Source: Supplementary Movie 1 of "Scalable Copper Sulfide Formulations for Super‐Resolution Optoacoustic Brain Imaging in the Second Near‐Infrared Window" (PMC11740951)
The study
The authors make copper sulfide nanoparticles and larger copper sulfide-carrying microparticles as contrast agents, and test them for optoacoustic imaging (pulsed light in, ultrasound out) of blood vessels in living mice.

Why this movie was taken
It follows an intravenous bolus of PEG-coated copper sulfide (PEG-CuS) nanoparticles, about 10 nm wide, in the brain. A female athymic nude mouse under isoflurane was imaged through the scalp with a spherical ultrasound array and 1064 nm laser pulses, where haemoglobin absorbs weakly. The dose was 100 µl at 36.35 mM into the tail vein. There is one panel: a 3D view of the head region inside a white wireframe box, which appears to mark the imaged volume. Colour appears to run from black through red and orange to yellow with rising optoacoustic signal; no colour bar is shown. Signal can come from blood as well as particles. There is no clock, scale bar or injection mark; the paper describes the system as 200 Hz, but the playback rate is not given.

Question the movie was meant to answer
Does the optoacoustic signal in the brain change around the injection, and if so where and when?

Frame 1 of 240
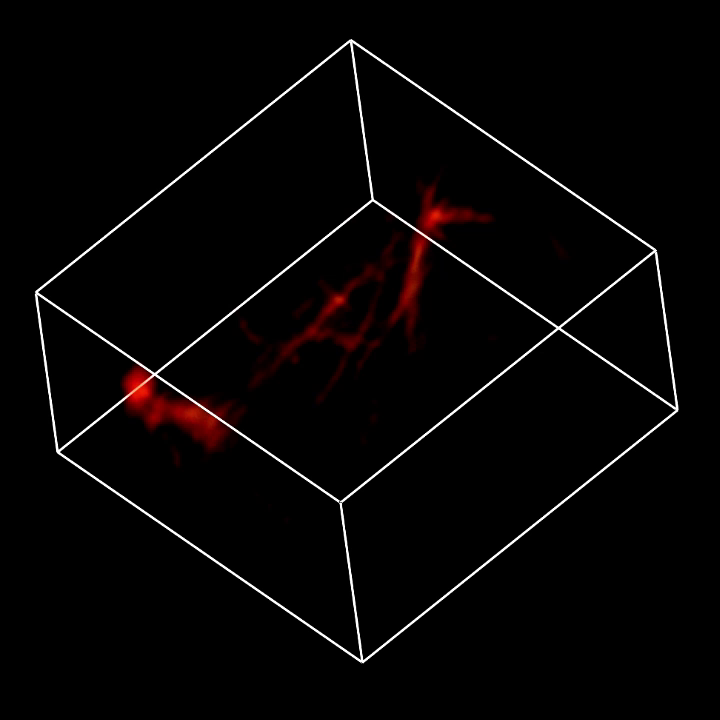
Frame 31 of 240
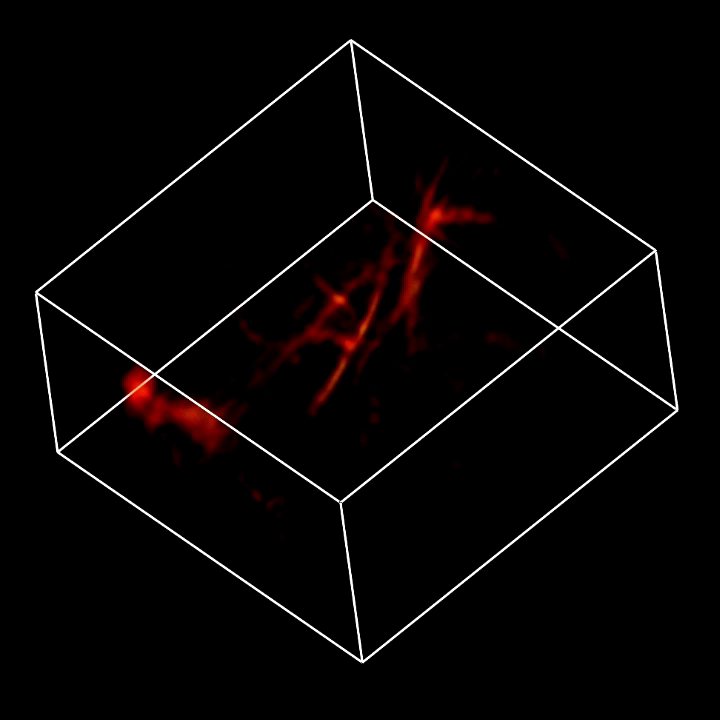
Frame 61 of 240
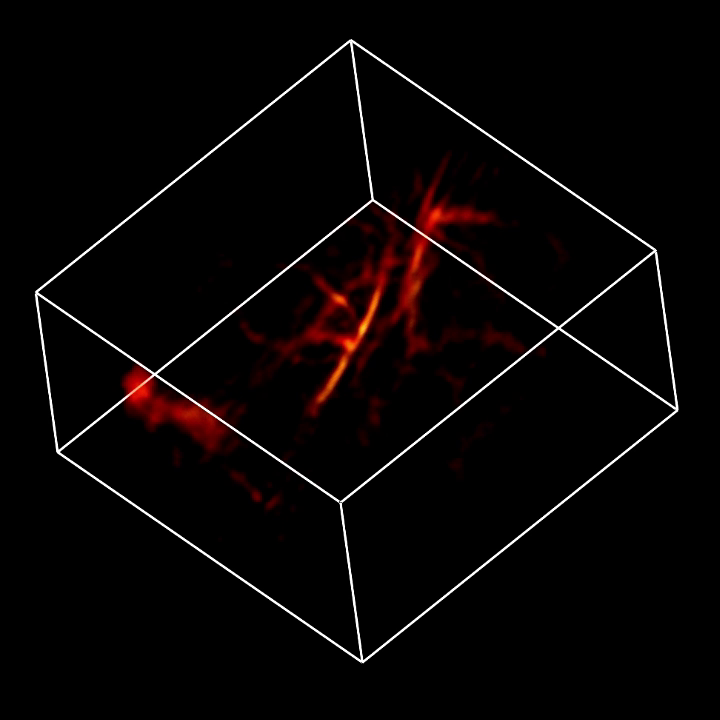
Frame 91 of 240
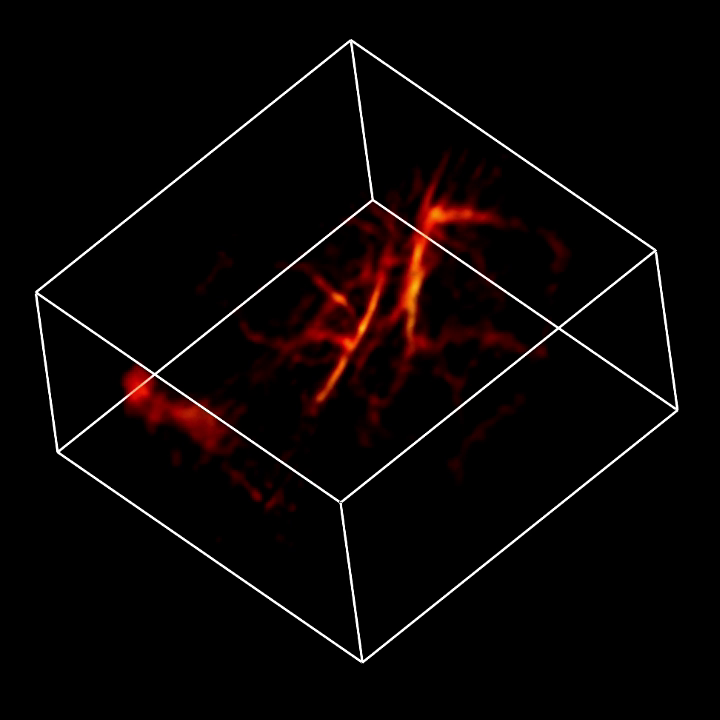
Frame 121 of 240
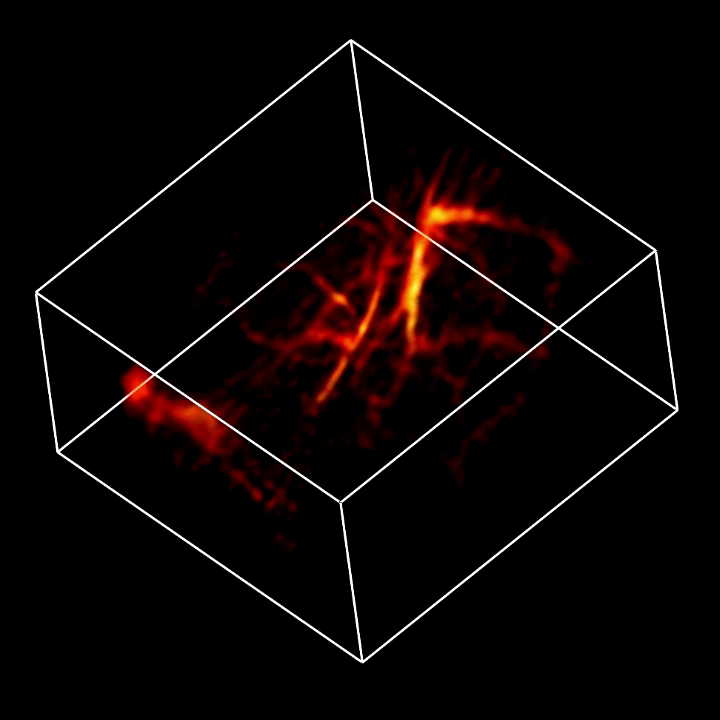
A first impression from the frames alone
Vessels visible before the rise seem to lose contrast during early filling, then return as late fillers. Seen: at frame 1 the limb from junction to crossing branch, the oblique run toward the patch and the strand up toward the trunk are all traceable. By about frames 62 to 103 they look blurred or fainter, although the slender vessel beside them is near its peak. From about frame 137 they return, and they end as some of the strongest lines. This revises the notes, which describe the junction link as newly emerging. Inference: these could be veins that first show haemoglobin alone, lose signal briefly, and gain particles only when venous blood arrives. The loss could come from haematocrit dilution, lower oxygenation, shading by newly absorbing arterial blood above, or negative reconstruction lobes beside bright arteries. Each has a different biological meaning. The size of the dip is judged by eye.

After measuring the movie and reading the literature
Vessels mostly do not dim before brightening
In one mouse, faint brain vessels that seemed to fade and then return as particles arrived mostly lost only contrast as nearby vessels lit up: one of four measured stretches truly dimmed, by about a seventh, and imaging artefact is a likely but unproven reason.

The claim is that three limbs of the fine network, visible before the bolus, lose contrast while a neighbouring slender vessel fills, then return late, perhaps as veins whose blood changes before particles arrive. The tests that would settle the cause (raw volumes, a second wavelength, a saline control) cannot be run on a rendered movie of one mouse.

The beginning and end hold. All four stretches I could measure are visible at frame 1 and end bright. The near oblique run stays near its starting value to about frame 100, then rises fivefold, whereas the slender vessel climbs from about frame 12 and peaks near frames 70-90. Late filling with a label-free baseline suggests veins, an inference in keeping with the staggered curves in Fig 2E.

The middle divides. Contrast against the flanks fell in three of four stretches, to 72-81% of baseline, so the reader's eye was right. Brightness along the vessel fell in only one of four. In the limb and near oblique run the centres never dropped more than 1% in any 12-frame mean, while the flanks about doubled or more. I read this as crowding by early-filling vessels. The reading depends on neighbours not adding to the centres. At the brightest crossing the display looks nearer to taking the brighter line than to adding, but blur may still add, and then a real fall could be hidden. Against me too, 30 of 305 pixels in the near oblique run did fall.

The exception is the dim far end of the oblique run: down 13.8% at frames 37-48, t=-7.5, with 238 of 394 pixels falling, and restored by about frames 73-84. Movement does not explain it. Nor does a region-wide change: the broad patch, equally late, moves by 1.5% and the near part of the same run by 0.9%, although the patch's brightest pixels do sag 1.4%. Early changes across that region are repeatable but balanced between gain and loss, and a toy back-projection gives lobes several times larger than needed; reviews describe such artefacts. This is plausibility, not proof. The dip tracks the slender vessel poorly, better fitting a decay already under way at frame 1, and its size shifts from 10.5 to 16.9% with the baseline chosen.

The paper reports late filling but no dip; none of its five plotted traces shows one. The other movies cannot test it. I score this as known late filling, plus a fade that is chiefly contrast, plus one small unexplained dip.

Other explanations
1. Haematocrit dilution, about 6%. Against: the equally late patch changes -1.5% (t=-1.3) and its end -1.5% (t=-1.5), the near part of the same run -0.9%. For: in the brightest patch pixels 81% fall, by a mean 1.4%, and brightness hidden by added blur could mask more in the near run.
2. Lower oxygenation, about 3%. Same uniformity problem; one wavelength only.
3. Shading by absorbing blood above, about 8%. Expected to track the arterial rise; it does so poorly.
4. Energy drift: frame jitter is shared between regions (r 0.26-0.84), but the patch is steady to 1.5%, so drift cannot give 14%. A low-end colour or opacity effect on a dim line could, and is counted with artefact.
5. Motion, about 1%: no shift registered.
6. A slow settling already under way at frame 1, unrelated to the bolus, about 17%: favoured by the decay fit.

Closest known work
PMC11740951 (source, opened): same experiment; staggered late filling is reported, so only the small far-oblique dip is left unreported.
PMC4486932 (opened in part): nearest opened bolus study, 4D optoacoustic ICG through the mouse heart with right-to-left delay. Same: staggered arrival. Differs: heart, and no pre-arrival dip in the passages read.
PMC3715274 (opened in part) and PMC3996917 (opened in part): reviews stating that limited bandwidth leads to negative image values and limited view distorts features. Same artefact class; no bolus movie.
PMC7289453 (abstract opening only): photoacoustic oxygenation 'initial dip' in mouse brain vessels after stimulation; a neural effect, not a bolus.
Searches for a haemodilution dip in optoacoustic bolus imaging found no match. What is left as new is one dim stretch in one mouse.

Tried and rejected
The upper strand trace was dropped because a neighbouring line overtakes its path. A pixel search for falls over 20% found small scattered spots, 732 of 15,570 visible pixels; it selects for minima, so regions fixed by geometry were used instead. The idea that the far dip mirrors the slender vessel fitted poorly. Flank-subtracted curves were run as a challenge and do show dips in 3 of 4 stretches; I read them as contrast, not signal. A check failed for a missing module; a check could not open supplementary images.

